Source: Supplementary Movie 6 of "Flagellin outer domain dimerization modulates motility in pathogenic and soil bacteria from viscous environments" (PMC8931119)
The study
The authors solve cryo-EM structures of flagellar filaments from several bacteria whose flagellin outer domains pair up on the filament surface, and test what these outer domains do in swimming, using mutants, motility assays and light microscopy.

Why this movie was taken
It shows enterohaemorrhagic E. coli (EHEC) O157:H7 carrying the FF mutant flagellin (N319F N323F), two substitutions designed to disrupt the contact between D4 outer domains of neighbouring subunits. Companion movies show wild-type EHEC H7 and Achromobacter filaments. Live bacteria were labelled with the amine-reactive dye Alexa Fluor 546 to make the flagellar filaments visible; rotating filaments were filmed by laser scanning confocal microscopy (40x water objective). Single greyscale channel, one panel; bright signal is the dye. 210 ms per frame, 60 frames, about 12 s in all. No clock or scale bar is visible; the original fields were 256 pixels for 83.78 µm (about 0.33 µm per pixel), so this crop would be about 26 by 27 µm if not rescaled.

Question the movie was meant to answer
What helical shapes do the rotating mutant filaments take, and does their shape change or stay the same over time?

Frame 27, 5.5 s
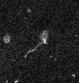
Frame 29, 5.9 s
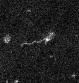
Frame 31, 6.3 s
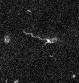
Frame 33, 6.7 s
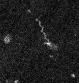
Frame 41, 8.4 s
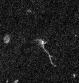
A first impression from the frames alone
Apparent wave spacing follows heading, so the line scan acts as a stroboscope that may reveal flagellar speed and sense. Seen: at a nearly constant reach of about 9 µm, waves look crowded (about 2 µm) when the flagellum points toward the top of the frame (6.7-6.9 s, 10.1-10.5 s). They look stretched (4 to over 5 µm) when it points toward the bottom (8.4-8.8 s, 11.6 s), and near 3 µm when it is close to sideways. The sequence repeats turn after turn. Inference: one helix of about 3 µm pitch, with waves running outward, is sampled by a slow scan going down the frame. This would give roughly 55 turns per second or more, in the pushing sense. A polymorphic switch would have to reverse twice in step with heading and keep the same wave height. Still images of this mutant could therefore be misread as straighter or more tightly coiled forms.

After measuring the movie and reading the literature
Slow scanning makes one spinning flagellum look shape-changing
In the second half of this line-scanned movie, one bacterial flagellum looks tightly waved when it points up the image and stretched when it points down, most likely because the slow scan runs against or with its travelling waves rather than because its shape changes.

A bacterial flagellum is a stiff helix that changes pitch in steps when its subunits repack. This movie was taken to see how the shapes of a mutant filament behave. From 5.5 s one long flagellum sweeps round just over twice as its cell pivots, and its waves look crowded, then stretched, then crowded.

The tests that would settle the cause, rotating the scan or using a fast camera, cannot be run here. What is seen is that in 34 of 34 frames of this one flagellum spacing can be measured, and it follows heading: 2.2 um up, 3.0 um sideways, 4.9 um down at the nominal pixel size. Waves per micrometre follow one sine along the vertical (R2 0.94), and the first turn predicts later frames (R2 0.93). Other fit settings keep the slope but lower R2, to 0.68 at worst. Reach stays near 9.25 um.

Switching should be stepped and tied to the cell, and real stretching should add over 1 um of reach. A slow scan running down the image fits better: outward waves moving with the scan look long, waves moving against it look short. Frame 26 suggests the top is scanned first. Simulated scans return the speed put in and no effect without rotation. The implied speed is about 54 turns per second, 47-59 across fits, in the pushing sense. Cause, sense and speed are inferred.

The rule is not general. Of six filament episodes, one shows it clearly and one, in Movie 3, partly (up against sideways only). The Movie 5 wild-type filament and the early left filament here show little or none; the early right one is mixed; Movie 4 could not decide. Slow turning might explain the absences but was not tested. The stable short pitch in Movie 5 leaves the paper's intermediate form credible.

The paper reads Movie 6 as frequent polymorphisms and does not mention heading. Supplementary Fig. 12a and b, 'normal' and 'intermediate', appear to show this same flagellum sideways and up, by position of cell, debris and tip, either in one turn or in two; the caption says wild type, the movie says mutant. For those two panels, one helix at two headings is the likelier reading.

Rolling-shutter distortion is known, and flagellar speed has been measured by fast camera. What is left as new is this measured case. It would be prudent to measure pitch on sideways filaments, or to rotate the scan.

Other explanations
(1) Polymorphic switching: would have to follow lab heading, reverse twice per turn and keep reach; two-level model R2 0.72 v 0.94. About 0.05 here, but it (or a speed difference) remains open for the early two-filament period. (2) True stretch by flow or load along the vertical: can give a sine; at fixed contour length and 0.21 um half-height, going from 2.05 to 5.3 um should lengthen reach by about 15 percent (1.3 um); observed -0.1 +- 0.14 um. About 0.03. (3) Foreshortening from a tilted pivot: needs a large change of reach; not seen. (4) Unequal pixels or fixed optical distortion: second harmonic 0.003 +- 0.006, and no dependence in Movie 5; excluded. (5) Heading-dependent fit bias: none in the zero-rotation simulation. (6) Pivoting during the scan: 2-3 deg over the rows of the flagellum, too small (estimate).

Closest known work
PMC13289718 (opened, passages): point- and line-scanned images are distorted by motion, the rolling-shutter effect, and can be corrected; same principle, but nothing in the passages on flagella or travelling waves. PMC7522084 (opened, passages): E. coli flagella at 400 frames/s, about 115 Hz in W3110, TEM pitch 3.0 um; same quantities, no scan effect. PMC8931119 (source, opened): reads such spacing differences as polymorphic forms. Six searches (titles and abstracts only) found no report of flagellar pitch varying with scan heading. New: the measured sine for one flagellum, and its match to two published panels.

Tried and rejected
Against my reading: early left filament shows only 14 +- 7 Hz and is longer-waved than predicted; early right reads 6.3-7.3 px in 11 of 13 frames up to frame 13 (predicted 6.5-7.2) but above 8 px in 7 of 8 frames from 16 to 23; over 37 early traces mean residual is -0.022 per px and r only -0.24. Movie 5 no dependence; including its crowded first frames the slope even has the opposite sign. Movie 4 no trend. Movie 3 down-pointing trace and one up-pointing trace (9.6 px) do not fit well. R2 falls to 0.68 with linear baselines. Starting points and headings in other movies and the early frames were hand-set; poor fits were dropped by R2 and length. Rejected: left-right, second-harmonic, time and two-state models.

